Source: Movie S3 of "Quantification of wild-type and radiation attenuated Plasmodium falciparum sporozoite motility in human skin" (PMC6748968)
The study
The authors inject Plasmodium falciparum sporozoites, the parasite stage taken from mosquito salivary glands, into the dermis of human abdominal skin explants. They film them by confocal microscopy and use tracking software to compare untreated sporozoites with radiation-attenuated ones, the form used in live malaria vaccines.

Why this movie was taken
It is an example from the radiation-attenuated group (20 krad, caesium source), chosen to illustrate how individual sporozoites move in the skin. The sporozoites express GFP (green). The injection also contained yellow-green fluorescent 500 nm latex particles to help find the injection site, so not every green object need be a sporozoite. The biopsy was sliced and imaged at 37 °C with a 40x objective. It is a single panel of one optical plane (no z-stack), so objects can leave or enter focus. About 1.7 s per frame, 400 frames, about 11 min. No clock or scale bar is visible in the frames provided.

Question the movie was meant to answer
How do individual irradiated sporozoites move in human skin, in path, direction and speed over time?

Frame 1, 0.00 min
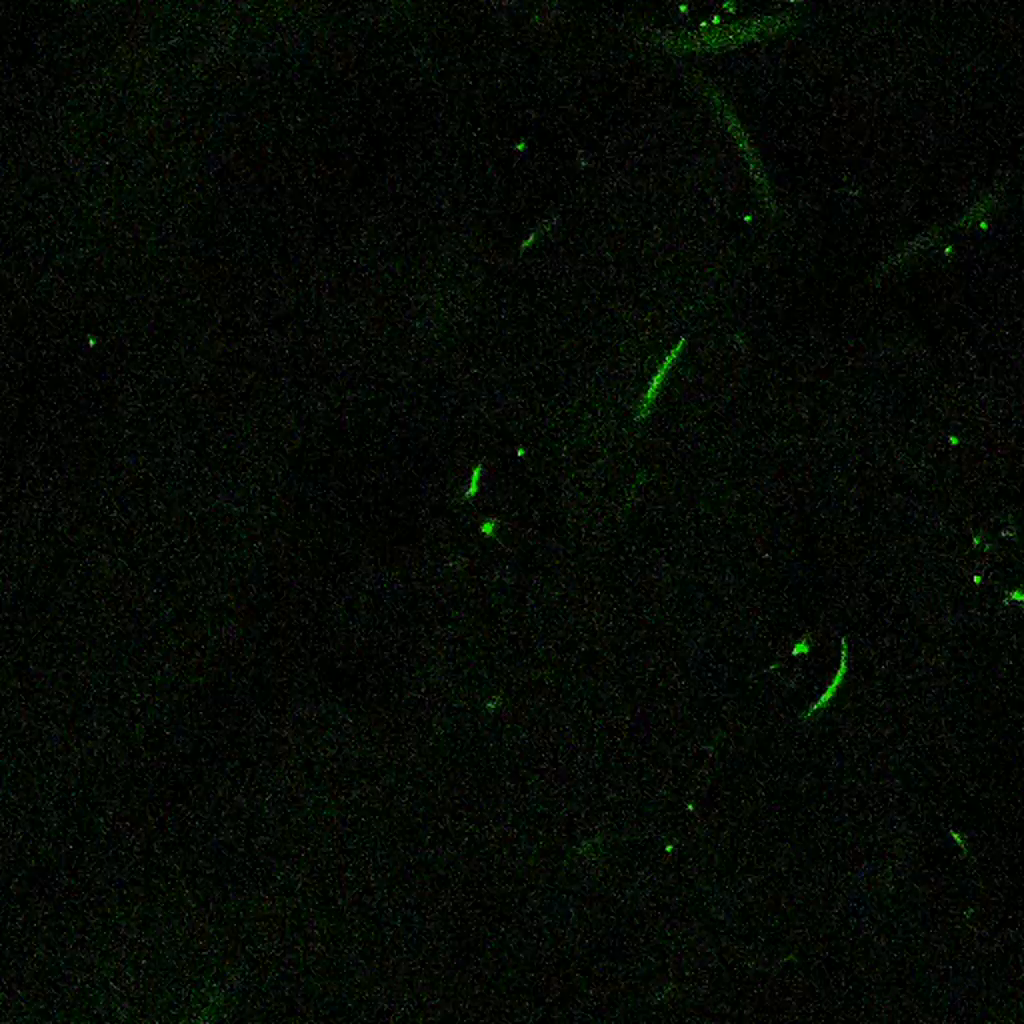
The system is the malaria parasite's skin stage: *P. falciparum* sporozoites loose in human dermis, where they must travel through a mesh of collagen and elastin to find a blood vessel and reach the liver. A sporozoite is a slender cell about 10 µm long, held in a crescent by microtubules beneath its membrane. It has no flagellum and does not crawl by changing shape. From other work, it glides: adhesins such as TRAP, secreted at the front, grip the surroundings while an actin-myosin motor under the membrane drives them rearward, at roughly 1-2 µm/s. Irradiation mainly damages DNA and so arrests later development in the liver; gliding needs no replication, so the question is how much of it survives a 20 krad dose.

At this moment, two GFP-expressing sporozoites lie nearly full-length in the optical plane, one a clear crescent, the other almost straight, perhaps because its curve is seen edge-on or tissue constrains it. Shorter rods are probably parasites crossing the plane obliquely. Round spots may be latex particles or sporozoites seen end-on. The wide, dim bands are probably autofluorescent matrix fibres. Intact shape and retained GFP suggest whole cells, but one frame cannot show which are gliding.

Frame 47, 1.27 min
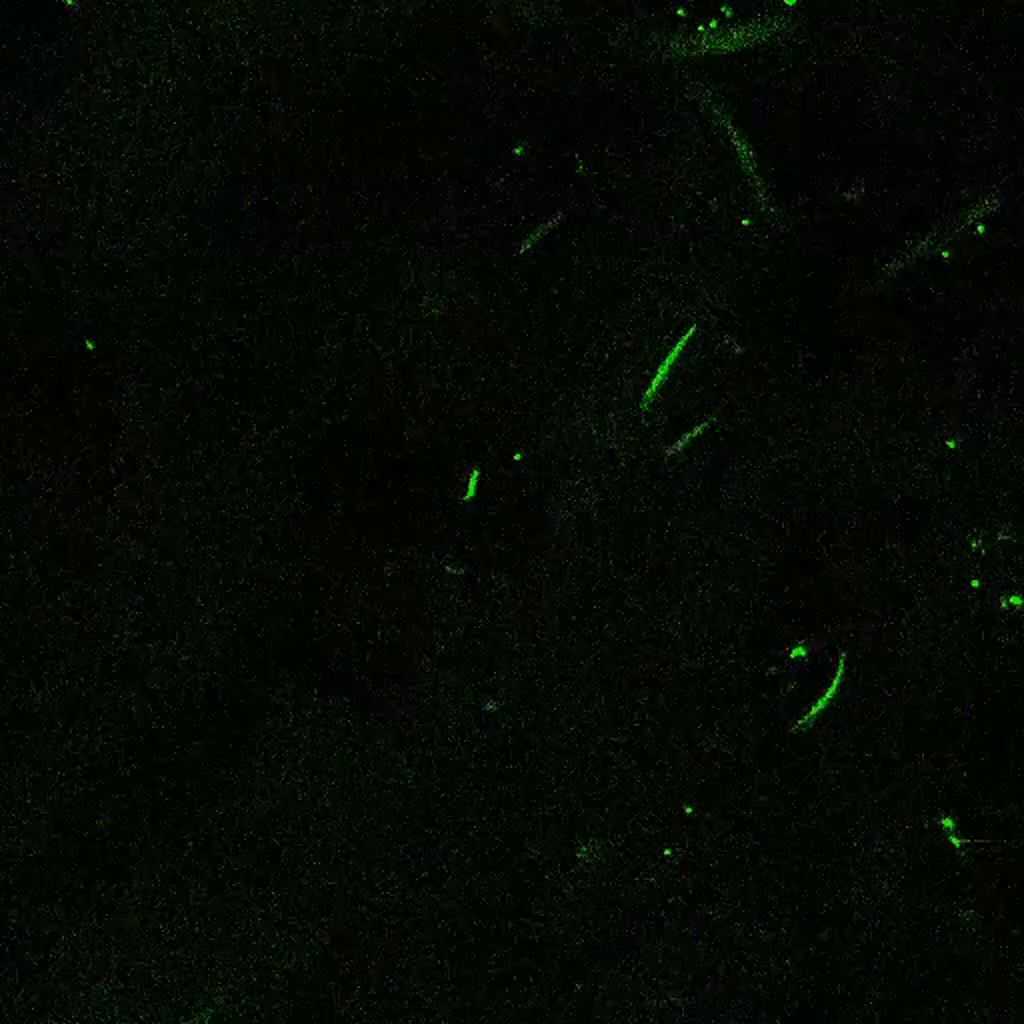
At least some irradiated sporozoites still drive their motor, but over this interval it produces more reciprocation than travel. The straight sporozoite slides along its long axis, forward until about 0.4 min, back in small steps until 1.0, then forward again within about 7 s, over roughly a quarter to a third of its length. Nothing marks its apical end, so "forward" means only the direction of its first stroke. A second sporozoite comes into view beside it, advances about a body length by 0.85 min, backs up about half a length by 1.1, then advances again. Nearby spots barely drift and the two cells reverse at different times, so shared tissue movement is unlikely.

This resembles "patch gliding" described on glass, where a sporozoite slides to and fro over one adhesion (PMC8557484). There the strokes peak faster than normal gliding; here they stay below about 0.5 µm/s if a cell is 10 µm long, so the likeness is only partial. Probably the motor is pulling on adhesins that are not released cleanly, or a fibre blocks the path; radiation cannot be singled out without untreated cells.

The crescent slips slightly back along its arc and then holds. The bright spot near the short, stationary rod fades, and a short rod briefly appears close by, so that spot was probably a sporozoite end-on rather than latex.

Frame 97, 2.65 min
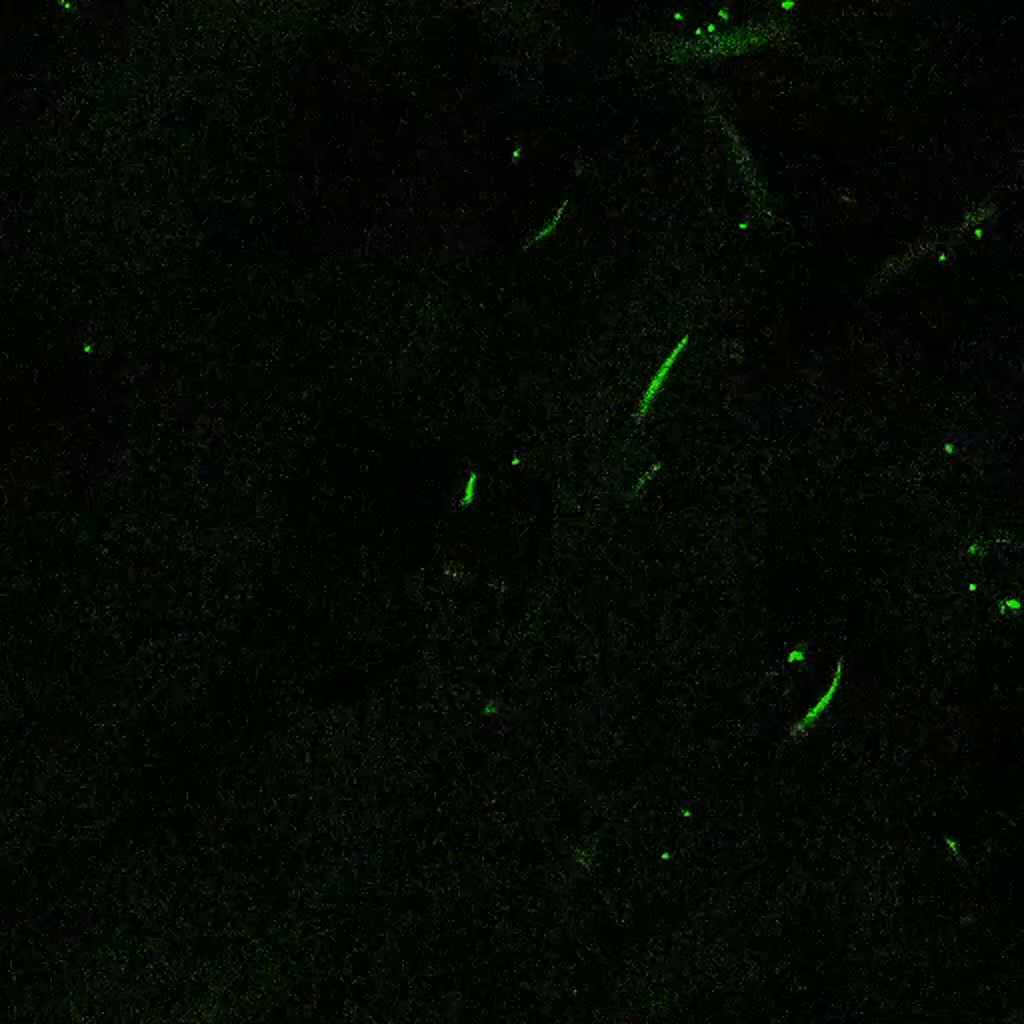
The reversals continue in both neighbouring cells, so the motor works but neither keeps a direction. The second sporozoite creeps forward until 1.5 min, then slides back about 0.6 body length by 1.75, roughly 0.4 µm/s if the cell is 10 µm long, repeating the backward stroke it made just after 0.9 min. Between 2.0 and 2.6 it makes two smaller to-and-fro strokes while becoming shorter in view, dimmer and steeper. It has probably turned and tilted out of the plane, so some of its movement may go unseen.

Its straight neighbour slides back by 1.49 min, pauses, then partly returns by 2.2, now over only about 15-20% of its length. The two cells' strokes are not in step, which again argues against tissue movement. Releasing some adhesions but not others, or pressing against matrix, could produce either pattern.

A dim parasite farther up becomes sharper and visibly curved as it slides about a quarter of its visible length by 1.6 min, then holds. The crescent and short rod move little beyond the slight drift shared by the round spots, so they are holding on, trapped or inactive; their preserved shape cannot separate these.

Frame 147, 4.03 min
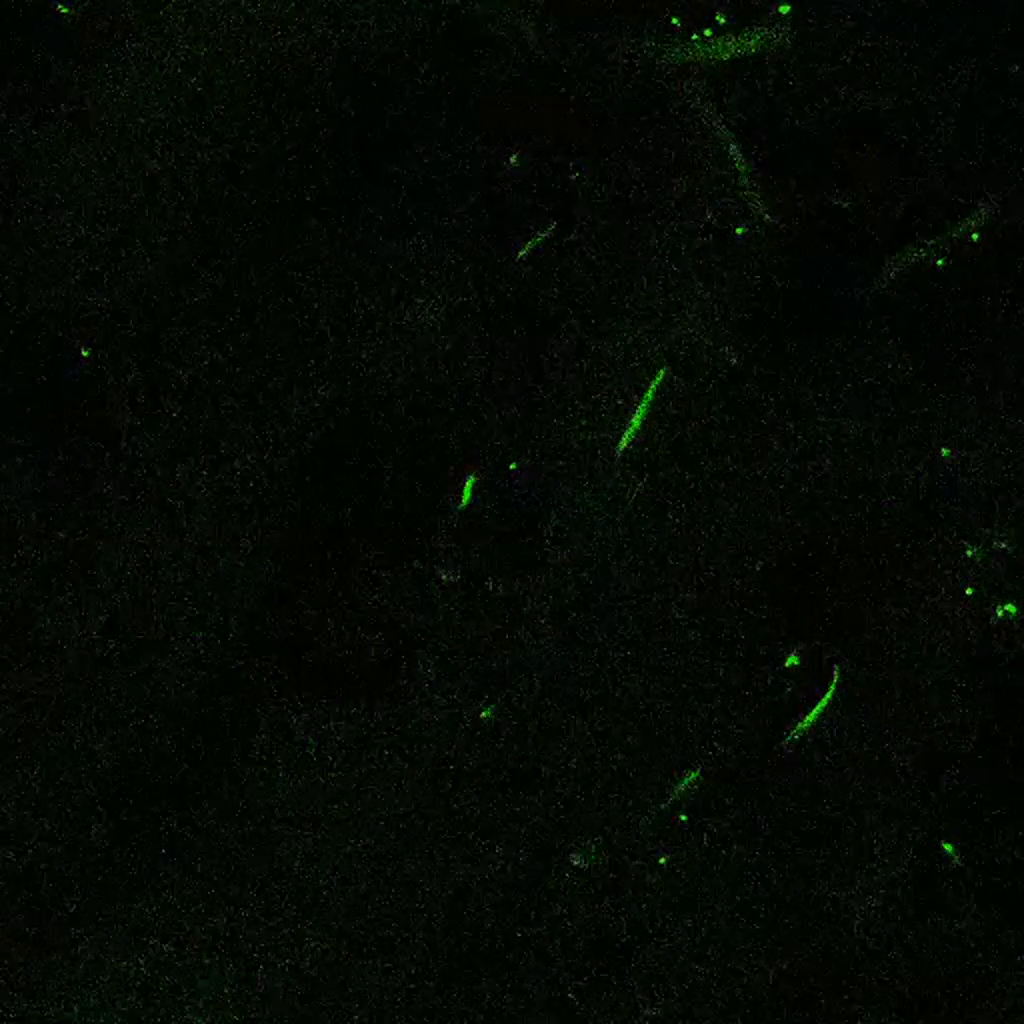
Irradiation has not abolished travel or turning, but several different parasites pass through the plane here. A strongly curved sporozoite left of the straight cell's track rounds a tight U-turn from 3.2 to 3.34 min, as a curved cell gliding along its own arc would, then heads past the lower round spot and sinks by about 3.6. It covers about 1.6 body lengths at roughly 0.7 µm/s if it is 10 µm long. Two more enter near the lower edge at 3.3-3.45. Short rods then surface farther right at 3.7-3.8 and again near the crescent at 4.0. The curved cell would need about 3 µm/s to be the 3.7 rod, so that one is more likely one of the lower-edge parasites, and the rod at 4.0 cannot be linked securely.

The straight sporozoite's reciprocation widens. It slides back about 0.85 body length between 2.7 and 3.05 min, dimming as it tilts or sinks, regains its earlier place by 3.7, then reverses again by nearly half a length by 3.95. Adhesions probably still turn over, but no direction is held.

The dim parasite farther up also slips back abruptly at about 3.55, undoing its earlier slide, so it too reverses. The straight cell's former companion fades out of the plane. The crescent and short rod barely exceed the shared drift, so cells given the same dose differ widely.

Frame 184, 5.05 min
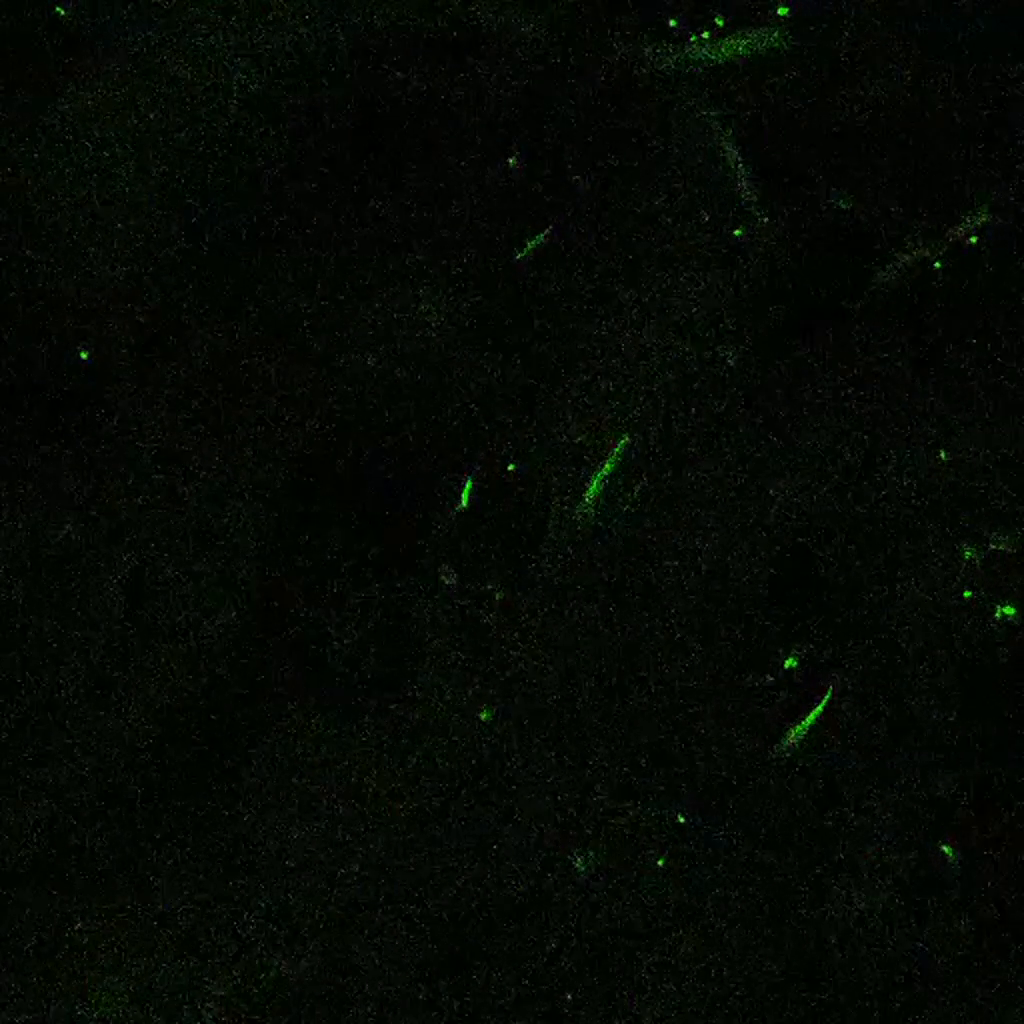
The straight sporozoite's motor goes idle and then restarts. The cell barely moves from 4.03 to 4.52 min, then slides back along its axis about 0.8 body length by 5.05, roughly 0.25 µm/s if it is 10 µm long. Its trailing-off lower end suggests it is angling out of the plane. Probably its adhesions hold, then give way; this is the same track as before, so matrix may be guiding it.

A gliding parasite passes the crescent: a sharp rod until 4.15, a faint streak from 4.33, a bright rod curving round by 4.5-4.6 and a blur by 4.71 fit one cell that dips and rises through the plane, at about 0.7-1 µm/s while it is sharp. Another sporozoite comes into view near the lower-left edge at about 4.7 min, glides about a body length at roughly 0.6 µm/s and fades by 5.0.

The crescent creeps backward about a fifth of its length along its arc, beyond the drift of the spots, flattening as its lower end defocuses, so part of this may be tilt. The short rod still holds its place. A dim rod beside the straight cell, perhaps its former companion, returns from about 4.1 to 4.75.

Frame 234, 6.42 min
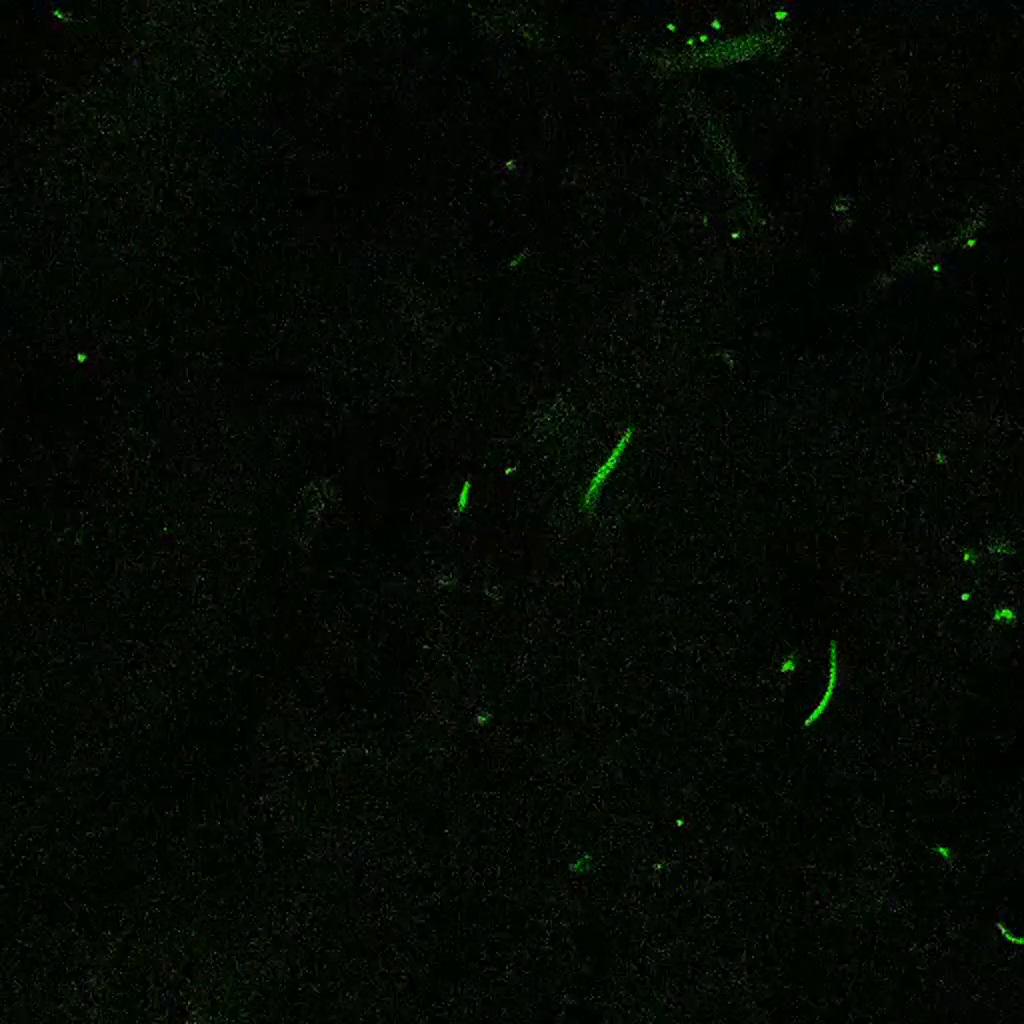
The crescent's motor is now clearly engaged, and it undoes the backward creep of the previous minute. The cell advances about 0.15 body length by 5.5 min, holds until 6.0, then slides up its arc by about a third of its length by 6.2, roughly 0.4 µm/s if it is 10 µm long, and stops. It follows its own arc, becomes more curved and comes fully into focus, while the neighbouring spot only drifts. Such stick-slip probably means that traction builds against adhesions until some release.

The straight sporozoite still holds no direction: it slips back about a third of its length while dimming by 5.51, idles, then returns to about its starting place by 6.42.

Faster travel also persists. One parasite sinks into view in the upper left at about 5.1 min, sharpens, and can be followed without a break until it leaves at the left edge by 5.7, nearly four body lengths, peaking at about 1.5 µm/s. Rods lower on that side at 5.7-5.8 cannot be linked to it. From 6.09 another parasite glides steadily from there toward the short rod, nearly two body lengths by 6.42 at about 0.9 µm/s, blurring as it leaves focus. Another sporozoite pivots through the plane near the right-hand fibre and disappears by 6.20; a curved one enters at the lower-right edge at 6.42. The short rod stays fixed.

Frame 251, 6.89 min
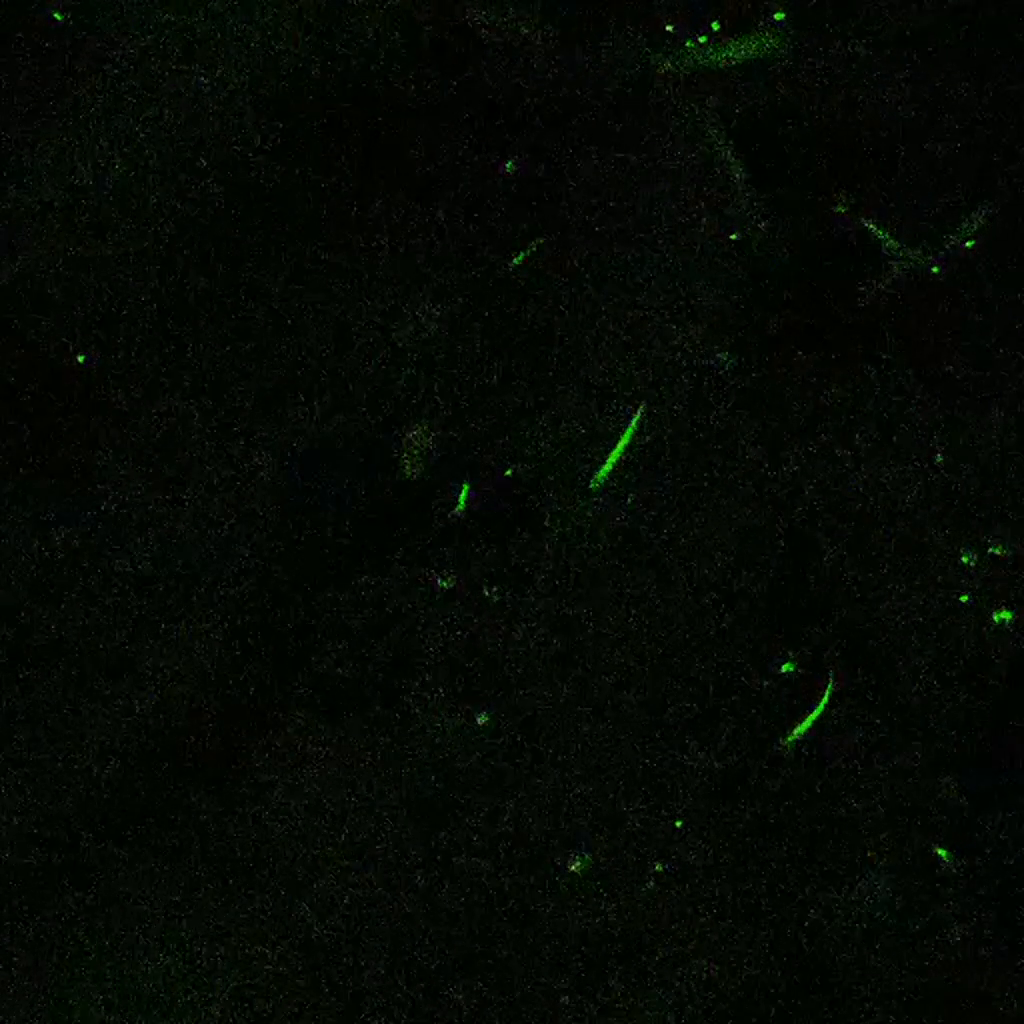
Both well-tracked sporozoites reverse or stall, but out of step, so each motor seems to act on its own local contacts rather than on a shared tissue movement. The straight cell continues its returning stroke by about a fifth of its length, slowing to a stop by 6.67 min as its lower end sharpens. The crescent holds its advanced position until about 6.7 min, then slides back down its arc by about 0.4 body length within some 12 s, about 0.35 µm/s if it is 10 µm long. This cancels its advance at 6.0-6.2 and leaves it flatter, so its stick-slip has so far given a to-and-fro rather than travel. An adhesion that lets go while stretched matrix recoils could do this. So could actin flowing first one way and then the other under the membrane, a state modelled to explain back-and-forth gliding in related parasites (PMC11631758).

Left of the fixed short rod, the glider that came from the lower left keeps moving, about a body length by 6.67, briefly sharpening and turning toward the rod, then barely advances. Near the right-hand fibre, a streak appears and lengthens toward the fibre, probably a sporozoite gliding or tilting into the plane. The parasite at the lower-right edge swings to a new angle and fades out by 6.73, so its path beyond that is lost.

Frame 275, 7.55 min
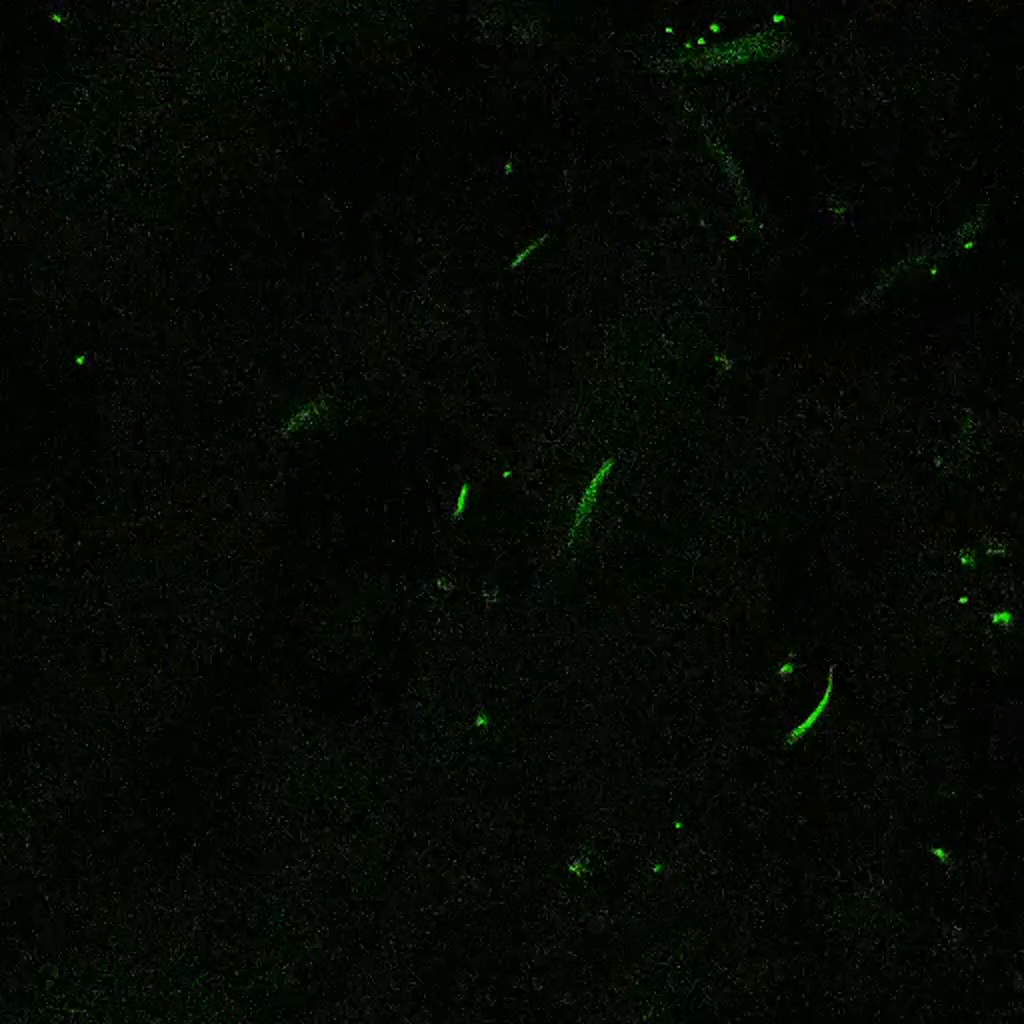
The straight sporozoite's motor repeats its stall-and-reverse cycle, and a fast glider starts again. The straight cell holds nearly still until 7.22 min, then slides back about 0.6 body length by 7.55, roughly 0.3 µm/s if it is 10 µm long. It bends slightly and dims as it leaves focus, along the same corridor as before. A long hold followed by uneven slipping fits adhesions giving way in steps, though matrix recoil could contribute.

The blurred parasite left of the short rod was only pausing: it advances about 0.7 body length by 7.00, roughly 1 µm/s, then fades by 7.33, so its apparent slowing may be a climb or dive out of plane. A blur farther left at 7.55 cannot be linked to it.

The crescent barely creeps, at most a tenth of its length, resting after its burst. By the right-hand fibre, the streak disappears while a dim signal extends along the fibre's line: probably a parasite turning to follow it, or the fibre itself coming into focus. The short rod stays fixed.

